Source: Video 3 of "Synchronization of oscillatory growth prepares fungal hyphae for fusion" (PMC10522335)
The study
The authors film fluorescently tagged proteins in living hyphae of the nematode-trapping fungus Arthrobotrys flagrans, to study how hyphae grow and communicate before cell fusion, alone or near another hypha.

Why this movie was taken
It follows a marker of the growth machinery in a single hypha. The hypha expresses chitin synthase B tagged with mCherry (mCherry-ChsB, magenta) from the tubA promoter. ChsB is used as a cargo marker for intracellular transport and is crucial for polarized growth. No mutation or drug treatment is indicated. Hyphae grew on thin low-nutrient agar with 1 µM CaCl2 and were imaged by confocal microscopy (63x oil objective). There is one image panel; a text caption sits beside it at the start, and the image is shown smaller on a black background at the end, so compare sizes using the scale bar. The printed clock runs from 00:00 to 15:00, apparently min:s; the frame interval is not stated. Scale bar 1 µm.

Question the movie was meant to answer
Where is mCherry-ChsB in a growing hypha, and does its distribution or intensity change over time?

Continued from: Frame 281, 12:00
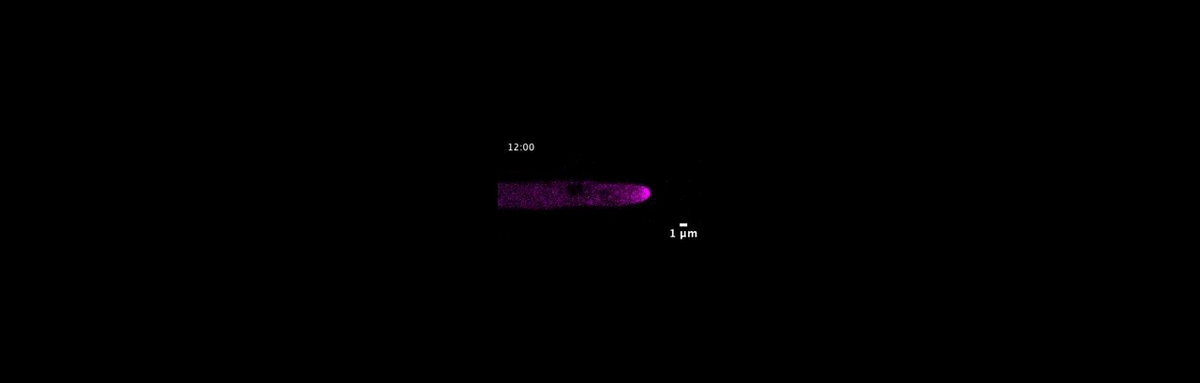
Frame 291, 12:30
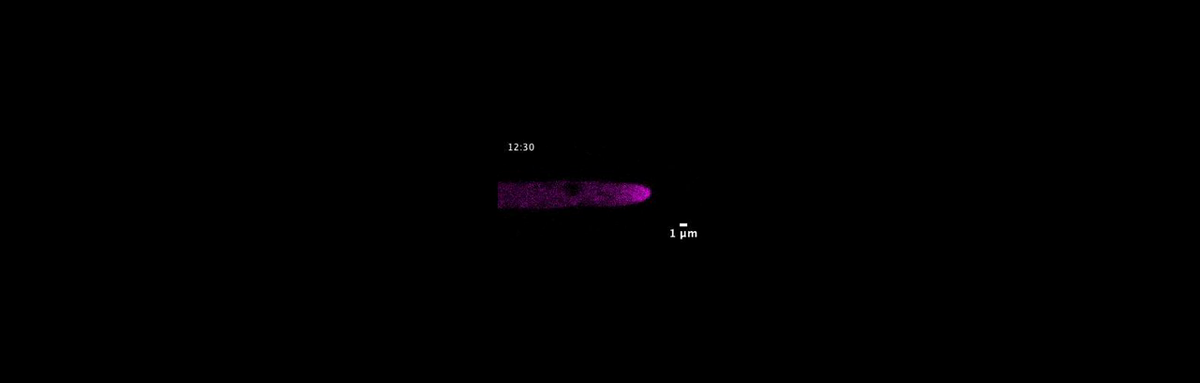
The hypha begins to loosen the apical ChsB store it had been building since 10:30. Within half a minute the intense focus in the last 1–1.5 µm of the dome dims, while the zone 2–5 µm behind it brightens, so the strongest signal now lies 1–2 µm behind the apex. The total in the dome stays about the same and the shaft hardly changes, which makes bleaching unlikely and points to cargo moving rearward, by spreading in the membrane or by recycling, rather than being lost; a small focus shift could also contribute. The same order, apex dimming while the subapex fills, was seen around 08:00.

The dome stays tapered as the focus weakens, further weakening the link between cap and tip shape. The apex makes no measurable advance, so the dispersal of stored ChsB brings no visible growth spurt.

The ChsB-excluding compartment shifts about 0.4 µm rearward and looks rounder and darker, and the small punctum on the opposite flank is no longer distinct.

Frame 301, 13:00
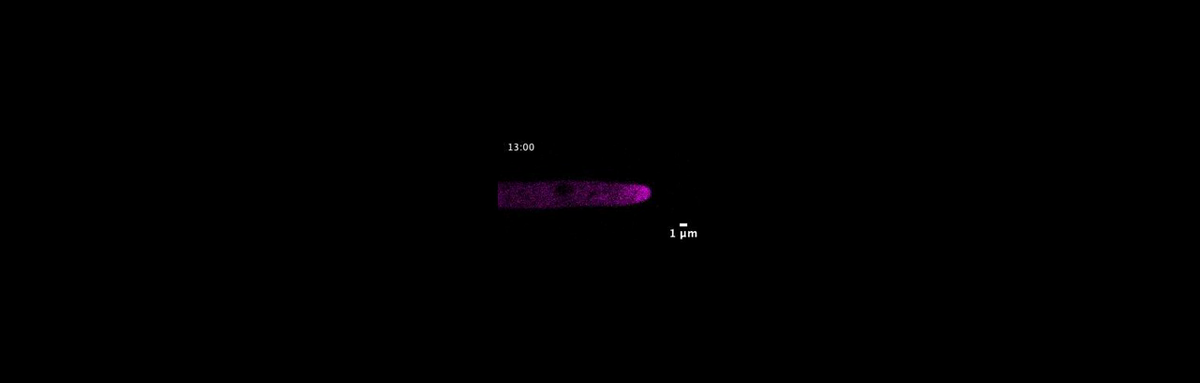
The hypha keeps its apical ChsB store in the loosened state reached at 12:30, neither refocusing it nor losing it. mCherry-ChsB still fills the last 2 µm or so of the dome fairly evenly and grades back about 3–4 µm, while the shaft changes little. Vesicle arrival has probably come close to balancing fusion and endocytic removal, so the loosening slowed after its abrupt start.

The dome is now blunter, half a minute after the focus weakened. Tip shape may therefore lag behind the spread of exocytosis, which would partly restore the link I had doubted, though a focus shift could also round the outline. The apex makes no measurable advance.

The ChsB-excluding compartment moves about 1.3 µm rearward, to roughly 11.5 µm behind the apex, and widens. With the tip stationary, this is organelle movement, by motors or cytoplasmic flow. A smaller ChsB-poor spot becomes clearer about 4 µm tipward of it, possibly a vacuole coming into focus.

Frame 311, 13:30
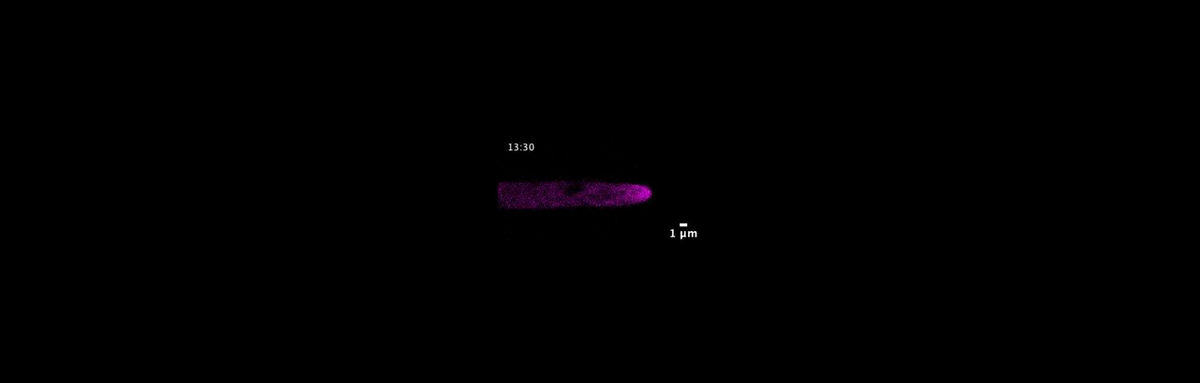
The hypha holds its apical ChsB store in the loosened state, with at most a hint of recovery. mCherry-ChsB changes by only a few per cent in the last 2 µm of the dome, is still strongest 1–2 µm behind the apex, grades back to about 3–4 µm, and lacks the tight focus seen at 12:00. The shaft is unchanged, so vesicle delivery still roughly balances spreading, fusion and endocytic removal. The apical outline is no sharper, so cap and tip shape give no clear sign of refocusing yet.

The apex creeps forward by about 0.1 µm, close to the measurement limit, after a minute without detectable movement. Extension from 12:00 to 13:30 is thus about 0.1 µm, against 0.2–0.4 µm expected from the rates earlier in the movie, so growth has clearly slowed even though the tip remains loaded with ChsB.

The ChsB-excluding compartment reverses, moving about 1 µm tipward, and looks more oblique and less sharply bounded. With the tip nearly still, this again favours motor transport or cytoplasmic flow.

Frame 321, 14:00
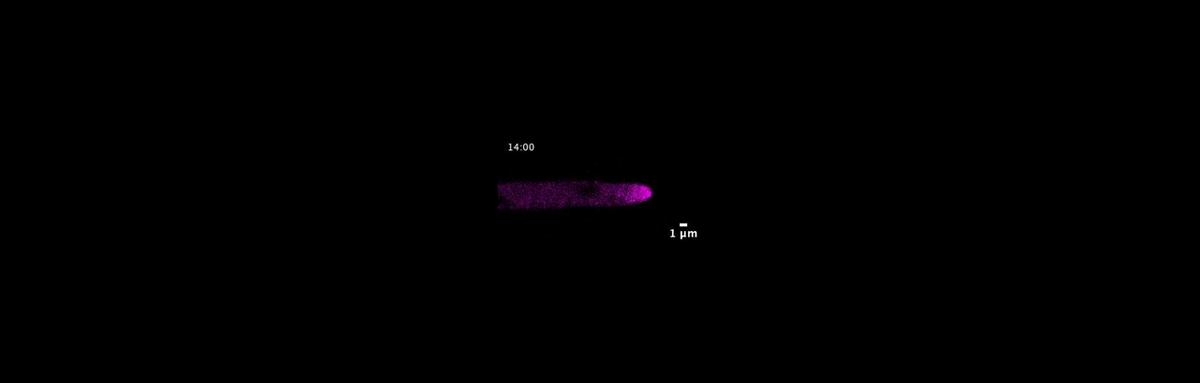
The hypha rebuilds its apical ChsB store. Over this half-minute mCherry-ChsB brightens through the last 2–3 µm of the dome, most strongly 1–2 µm behind the apex, and the total in the dome rises while the shaft stays similar. Vesicle delivery or retention has therefore probably outpaced fusion and endocytic removal, though a small focus shift could contribute. The dimmer stretch from about 5 µm back is largely where the ChsB-excluding compartment has arrived, so it is weak evidence that subapical cargo has been emptied into the cap. The rebuilding comes two minutes after the maximum at 12:00, in step with the earlier cycles.

The dome is full although the cap is strong, so tip shape does not reliably follow the visible store. The apex advances by less than 0.1 µm, so a loaded tip is not enough to restore faster extension.

The compartment moves about 2 µm further tipward, to roughly 8.5–9 µm behind the apex, its closest approach so far. With the tip nearly still, this favours motor transport or cytoplasmic flow. Its blurred edge suggests that it has partly left focus. Far behind it, a second ChsB-poor area starts to show where the hypha leaves the field.

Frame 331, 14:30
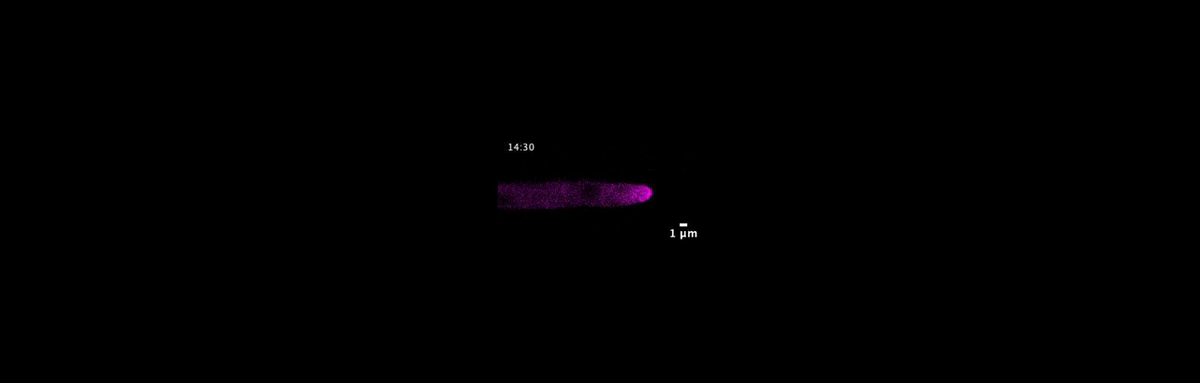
The hypha keeps its growing point loaded with ChsB and packs it closer to the apex, while the subapex behind refills slightly. mCherry-ChsB gains in the last 1 µm of the dome and falls a little 1–3 µm back, and the zone about 5–7 µm behind the apex, ahead of the ChsB-excluding compartment, brightens again. Cargo in the dome has probably moved forward, and new vesicles may be arriving from the shaft, or recycled cargo may be collecting behind the cap. The shaft changes little, so a general rise in signal is unlikely, though a small focus shift could contribute.

The dome tapers slightly more. The apex again creeps forward by less than 0.1 µm; together with the two previous half-minutes this makes about 0.2 µm, so extension has slowed to roughly 0.15 µm per minute rather than stopped.

The compartment nearly stops about 8.5 µm behind the apex, ending its tipward run. It lies closer to the hyphal axis, so it has probably settled or rolled slightly. A second ChsB-poor area is now distinct about 19 µm behind the apex, at the limit of the field. Two such bodies about 10 µm apart would suit a row of nuclei, though vacuoles remain possible.

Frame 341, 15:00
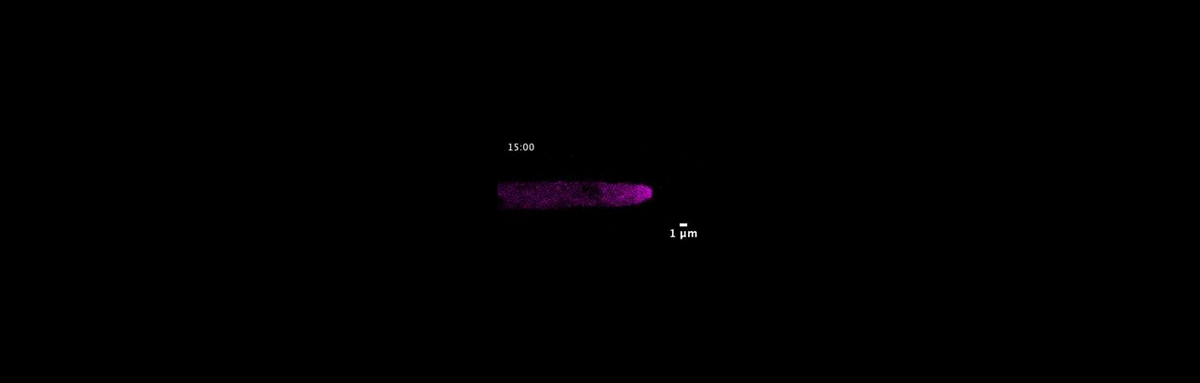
The hypha loosens its apical ChsB store again. The intense focus in the last 1.5–2 µm of the dome dims, while the zone 3–7 µm behind it brightens and forms a broad, shallow gradient reaching to the ChsB-excluding compartment. Opposite changes at tip and subapex make bleaching an unlikely cause. They fit cargo spreading or being recycled rearward, perhaps with new vesicles arriving behind the tip, better than fusion alone, though a focus shift could contribute.

The dome becomes blunter as the focus weakens, and the apex makes no measurable advance. The compartment stays about 8.5 µm behind it and looks wider. The signal is clearly stronger on its tipward side, so it may partly hinder mixing with the shaft. The second ChsB-poor area remains at the far end of the visible shaft.

Over 15 minutes, ChsB stays enriched at the apex but pulses between focused and loosened states about every 2–2.5 minutes, with unequal strength. The tip extends about 3.1 µm and slows steadily, from roughly 0.3 µm per minute in the first third to 0.1 µm per minute in the last.

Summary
A hypha extends only at its apex, where vesicles in filamentous fungi deliver membrane and wall-building enzymes. Here mCherry-ChsB stays enriched in the apical dome above a weaker, grainy cytoplasmic pool, probably vesicles and endomembranes. The balance between vesicle arrival, fusion and recycling probably sets the visible store, which tightens and loosens repeatedly. It is strongest near 01:00, 02:30 (weakly), 05:00, 07:00–07:30, 09:30 (weakly), 12:00 and 14:00–14:30, and loosest near 02:00, 03:30, 06:00, 08:30, 10:30, 13:00 and 15:00. Successive maxima are therefore about 2–2.5 minutes apart, although their height varies.

The apex advances about 3.1 µm and slows steadily, from roughly 0.29 µm per minute over the first five minutes to 0.22 and then 0.11. It nearly stalls from 05:00 to 06:00 and from 12:00 to 13:00, both while the cap is loosening. The tip stays several micrometres inside the recorded field, so the late slowing is not caused by clipping. A ChsB-excluding compartment meanwhile moves back and forth.

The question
The movie clearly answers where ChsB is: it marks the apical dome at every time shown, strongest in the last 1–3 µm, with a weaker pool along the shaft (00:00, 04:00, 09:00, 12:30).

It also shows that the distribution and intensity change. ChsB never leaves the tip, but cap depth and brightness pulse: compact at 01:00, diffuse at 02:00, intense at 05:00, dim at 06:00, intense at 07:30 and 12:00, loose at 13:00. There is no lasting trend in cap or shaft brightness, so bleaching does not explain it, and the cap does not follow the sharpness of the shaft's edges or the shaft's width, which makes whole-cell focus drift a poor explanation. The rhythm is suggested rather than proven: one hypha sampled every 30 s gives only seven maxima, and the periodicity stands out only modestly from noise. In a second hypha filmed by the authors with mCherry-ChsB and GFP-SofT (Video 4), the tip ChsB also pulses, about every 4 minutes, so pulsing is not peculiar to this cell. Pulsed calcium influx is thought to coordinate actin assembly and exocytosis in polarised fungal growth (PMC8092280), and could drive such cycles, but nothing here reports calcium.

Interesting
1. The ChsB store and extension may be weakly coupled. Until 08:00 the apex advances about 0.18 µm in half-minutes when the cap brightens and 0.10 µm when it dims; afterwards growth slows and no relation is seen. Confidence is low because steps are near the measurement limit and a brighter tip can look slightly farther forward. Fast imaging of tip outline by an independent membrane or wall marker together with ChsB and an exocyst marker, with cross-correlation over many hyphae, would test this.

2. The ChsB-excluding compartment moves both ways but gains about 5–6 µm overall, closing from about 11 to 8.5 µm behind the apex, and a second one appears about 10 µm behind it from 14:00. In Video 4 similar rounded bodies, several micrometres apart, exclude both ChsB and SofT. A row of nuclei is plausible and vacuoles are not excluded. I am confident of the movement, not the identity or cause. Nuclear and vacuolar markers, plus microtubule depolymerisation, would separate these.

3. When the store loosens, the apical micrometre dims first and the brightest zone shifts to 1–2 µm behind it (05:30, 08:00, 12:30). At 12:00–12:30 the dome's total hardly changes, so ChsB is redistributed rather than lost. This would fit rearward spread toward a subapical endocytic collar, as shown for ChsB in Aspergillus nidulans (PMC5880334), but new arrivals behind the tip are possible. Confidence is low to moderate. Photoconvertible ChsB, z-stacks and endocytosis inhibition would test it.

